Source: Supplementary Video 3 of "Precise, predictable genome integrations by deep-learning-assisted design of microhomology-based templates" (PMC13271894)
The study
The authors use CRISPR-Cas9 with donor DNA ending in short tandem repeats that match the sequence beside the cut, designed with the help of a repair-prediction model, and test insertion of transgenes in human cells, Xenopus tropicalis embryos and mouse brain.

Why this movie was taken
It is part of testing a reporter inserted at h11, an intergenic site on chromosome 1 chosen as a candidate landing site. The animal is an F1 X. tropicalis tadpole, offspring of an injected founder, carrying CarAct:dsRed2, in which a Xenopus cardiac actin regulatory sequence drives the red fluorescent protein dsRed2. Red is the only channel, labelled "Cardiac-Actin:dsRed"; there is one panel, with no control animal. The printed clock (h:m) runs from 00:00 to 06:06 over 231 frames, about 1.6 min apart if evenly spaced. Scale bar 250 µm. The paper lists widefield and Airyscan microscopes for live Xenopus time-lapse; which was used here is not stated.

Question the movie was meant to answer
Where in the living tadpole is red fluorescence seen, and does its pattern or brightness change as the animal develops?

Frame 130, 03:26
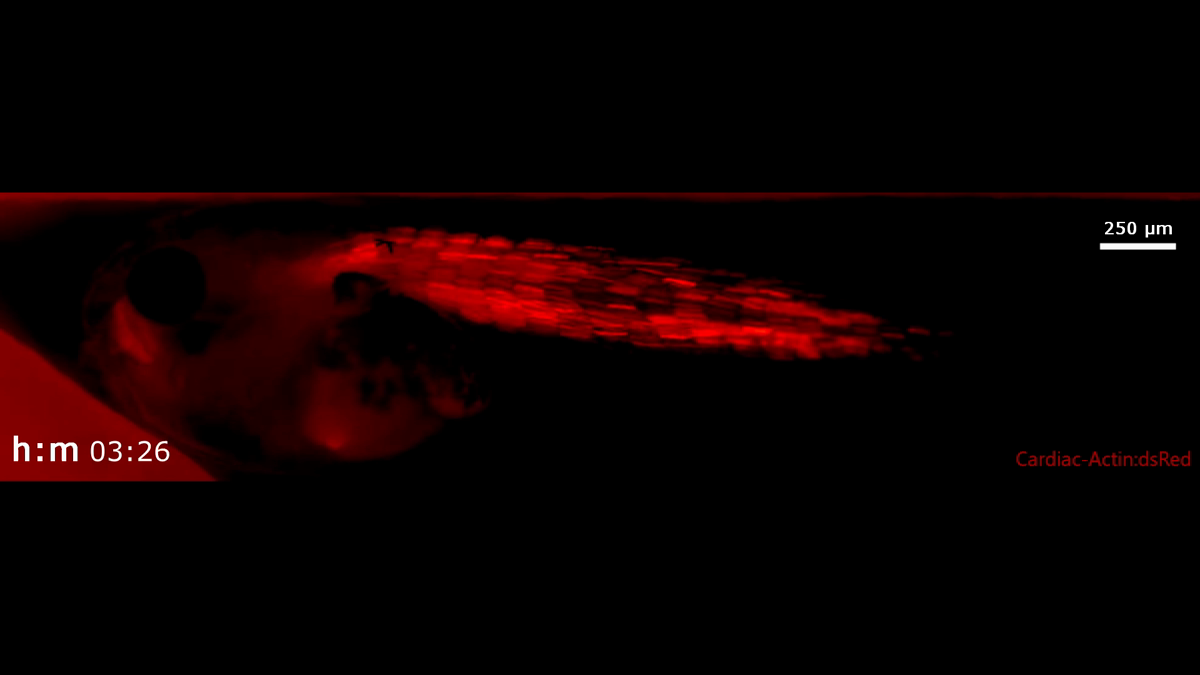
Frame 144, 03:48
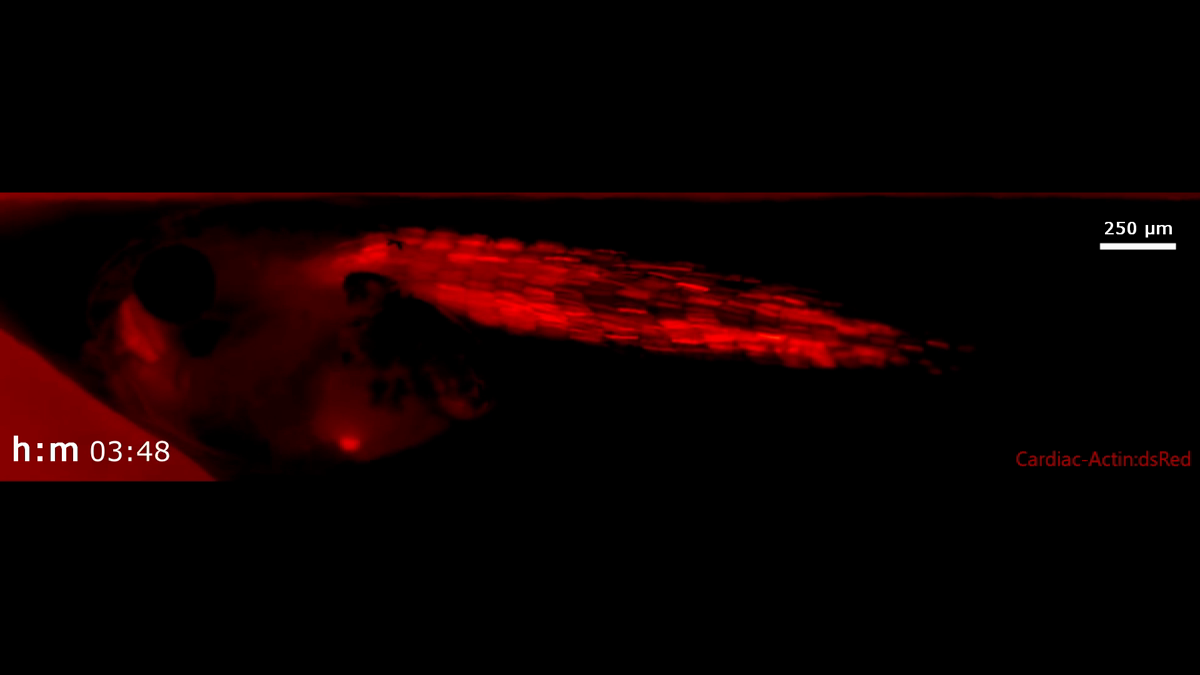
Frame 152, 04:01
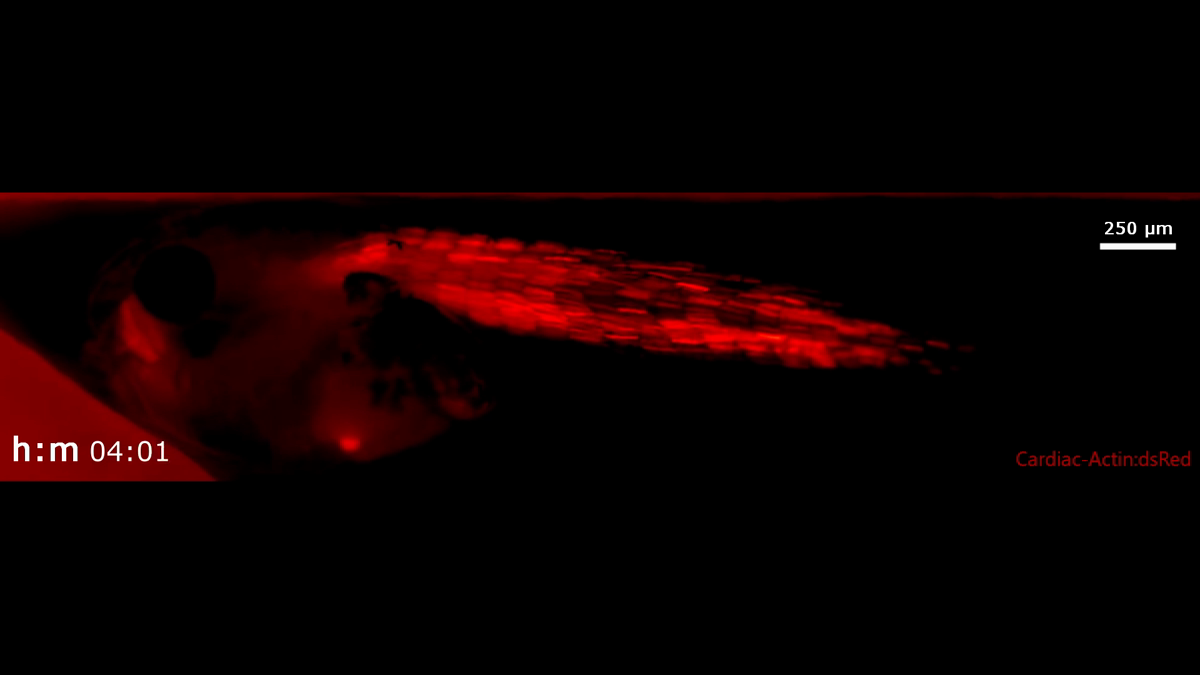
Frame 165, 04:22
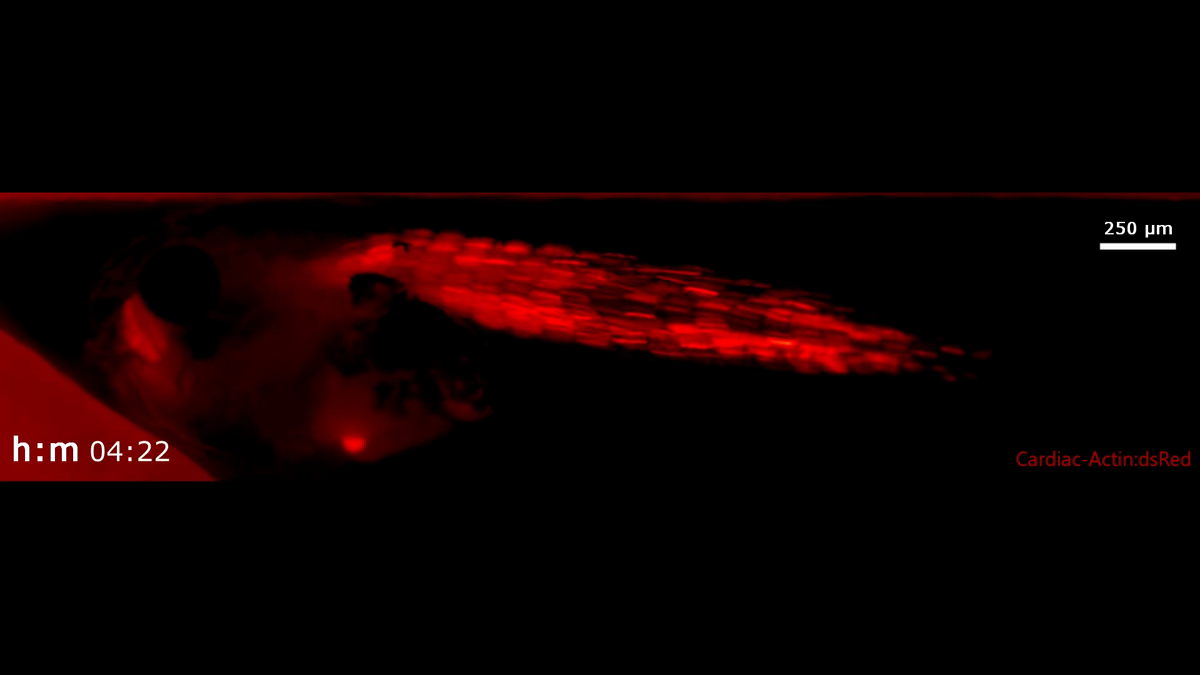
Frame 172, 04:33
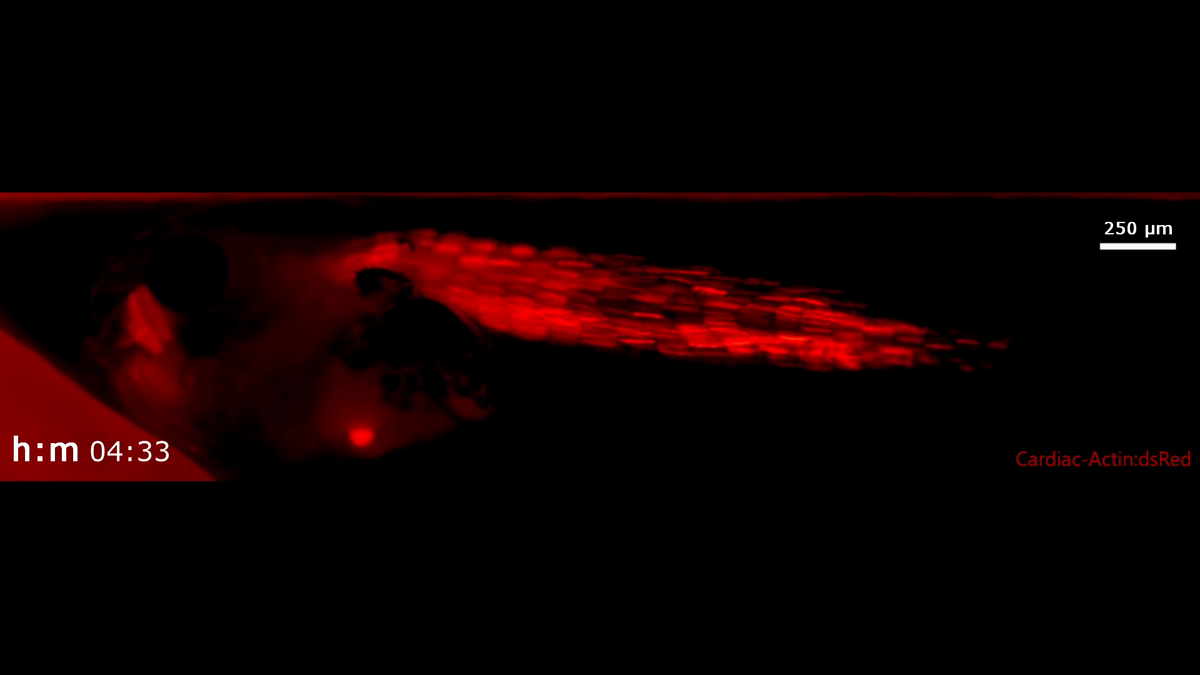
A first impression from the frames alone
A compact ventral body condenses, brightens to the display limit and becomes a disc. The spot is weak at 03:13, brightens in each of the next pictures, and is a crisp disc of about 80-90 µm by 04:57, travelling with the gut and surrounded by a diffuse halo. A faint elongated band seems to run rearward from beside it in the late pictures, and its outline looks flatter at the end than at 05:08. Its place favours gallbladder filling with autofluorescent bile, or concentrated gut contents. A dsRed2-positive heart rolled into view is the main alternative, and ectopic expression in a visceral organ would matter for an h11 landing site. Its gradual rise begins before the large roll, so the roll alone does not explain it.

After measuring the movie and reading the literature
Round glowing spot, perhaps gallbladder, in reporter tadpole
In one tadpole carrying a red muscle reporter, a round spot under the gut appears and brightens past the display limit as the animal slowly rolls; it looks more like a naturally glowing gallbladder than muscle or heart, but this was not tested.

The tests that would name this organ (non-transgenic siblings, a second channel, a ventral view) do not exist in the material opened. What follows is one animal in one movie; 0 of 3 other movies show the spot, and none is a fair control.

The tadpole carries a red reporter meant for muscle. Late in the movie a round spot lights up on the lower front of the gut. It is real. Before frame 122 this place shows only the diffuse gut glow (about 95 of 255). Successive plateaus then read 127, 175, 197, 208, 217, 231 and 244, and the spot is clipped from about frame 181. The bright wedge at the left holds at 128-133, so the display did not drift.

Two cautions change the picture. The 231 frames contain only some 32-34 different images, roughly 11 minutes apart by the printed clock, so a heartbeat could not be seen. And growth from about 57 to 94 µm occurs mostly while the centre is clipped; fits ignoring clipped pixels give about 57-76 µm late on. 'Becomes a disc' is sound; 'grows' is not established.

Pose matters. The spot appears at the lower limb with a small pose change, is elongated there (axis ratio about 1.3) and is round (1.03-1.06) after the large roll, as a roundish body turning into view would be. Yet in five pictures, frames 133-161, the eye stays put while the spot climbs from 175 to 231. Filling, thinning yolk or focus could add to it. Jaw and throat glow rise too in those pictures, by about a fifth, so the timing does not separate bile from dsRed2.

A heart is unlikely: a dark oval resembling the pericardial space, placed by eye, lies well in front. Anti-dsRed staining of one F2 animal shows muscle but no disc. Position, roundness and appearance on rolling fit the gallbladder by established anatomy; autofluorescent bile is then the simplest source. That is inference, at about 58%. Against it, the green movie of another, unrolled line shows no counterpart. Gut contents come next; ectopic dsRed2 remains possible.

The source passages found describe muscle expression and do not mention the spot; Fig. 3k and 3l show none, and Supplementary Fig. 11 is molecular only. The nearest paper opened reports yolk autofluorescence fading in tadpoles (PMC3773334). The likely value is a caution for reading reporter tadpoles, not new biology.

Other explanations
1. Autofluorescent gut or foregut contents: about 18%. For: lies in the gut mass, which is diffusely red from the start. Against: stays round and near one place relative to the eye (dy 150-172 px from frame 124 on), with no travel along the gut.
2. dsRed2 in a visceral organ (ectopic or position effect): about 10%. For: rises together with jaw (x1.22) and throat (x1.23) over frames 133-161. Against: absent from the one F2 anti-dsRed volume and from the F0 and F1 pictures in Fig. 3, views that could miss it.
3. dsRed2-positive heart: about 5%. For: cardiac actin promoter. Against: a dark oval resembling the pericardial cavity lies about 100-120 px (350-400 µm, by eye) in front of the spot; automatic tracking of that oval failed. No beat test is possible at about 11 min per picture.
4. Debris, ingested particle or reflection: about 5%. Against: moves with the animal for about 3 h of printed time and changes aspect with pose.
5. Something else: about 4%. Display drift as the cause is excluded (constant wedge), though clipping inflates late size.

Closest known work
NEAREST OPENED: PMC3773334 (passages): X. laevis Flk1:eGFP tadpoles; embryo and yolk autofluorescence gradually disappears and yolk retracts at stage 40 and beyond. Same: non-reporter gut glow fading with age. Differs: green, no gallbladder in the passages read. Left as new: only an unidentified compact red spot in one reporter tadpole.
PMC13271894 (source, opened): same transgene; reports muscle, does not mention the spot.
PMC12897640 (abstract; keyword search of the text gave no match): autofluorescent tyrosinase-deficient melanophores confound GFP imaging in X. tropicalis; other cell type.
PMC11476521 (one passage): protoporphyrin red fluorescence in liver, pronephros and intestine of fech-mutant zebrafish.
PMC2586619 (abstract only): live hepatobiliary imaging in clear medaka with probes.
PMC2706234 (passages) and PMC9260042 (reference match only): no help. None documents a red autofluorescent gallbladder in Xenopus; ten searches of titles and abstracts at most cannot show that none exists.

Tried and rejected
Roll as the whole cause: not supported, since brightness rises 175 to 231 at near-constant eye height in 5 pictures, but eye position is only a proxy. Illumination drift: rejected by the constant wedge. Growth from 57 to 94 µm: not accepted, because of clipping. Gaussian fits of frames 124-168: discarded, ill-conditioned. Automatic dark-oval tracking: ran to the edge of its search box; the cavity was placed by eye. Spearman of brightness against eye height (-0.84, n = 9): points towards a link with pose, but both trend with time, so it decides nothing. Beat test: impossible at this sampling. First tracking script ran out of memory, redone.

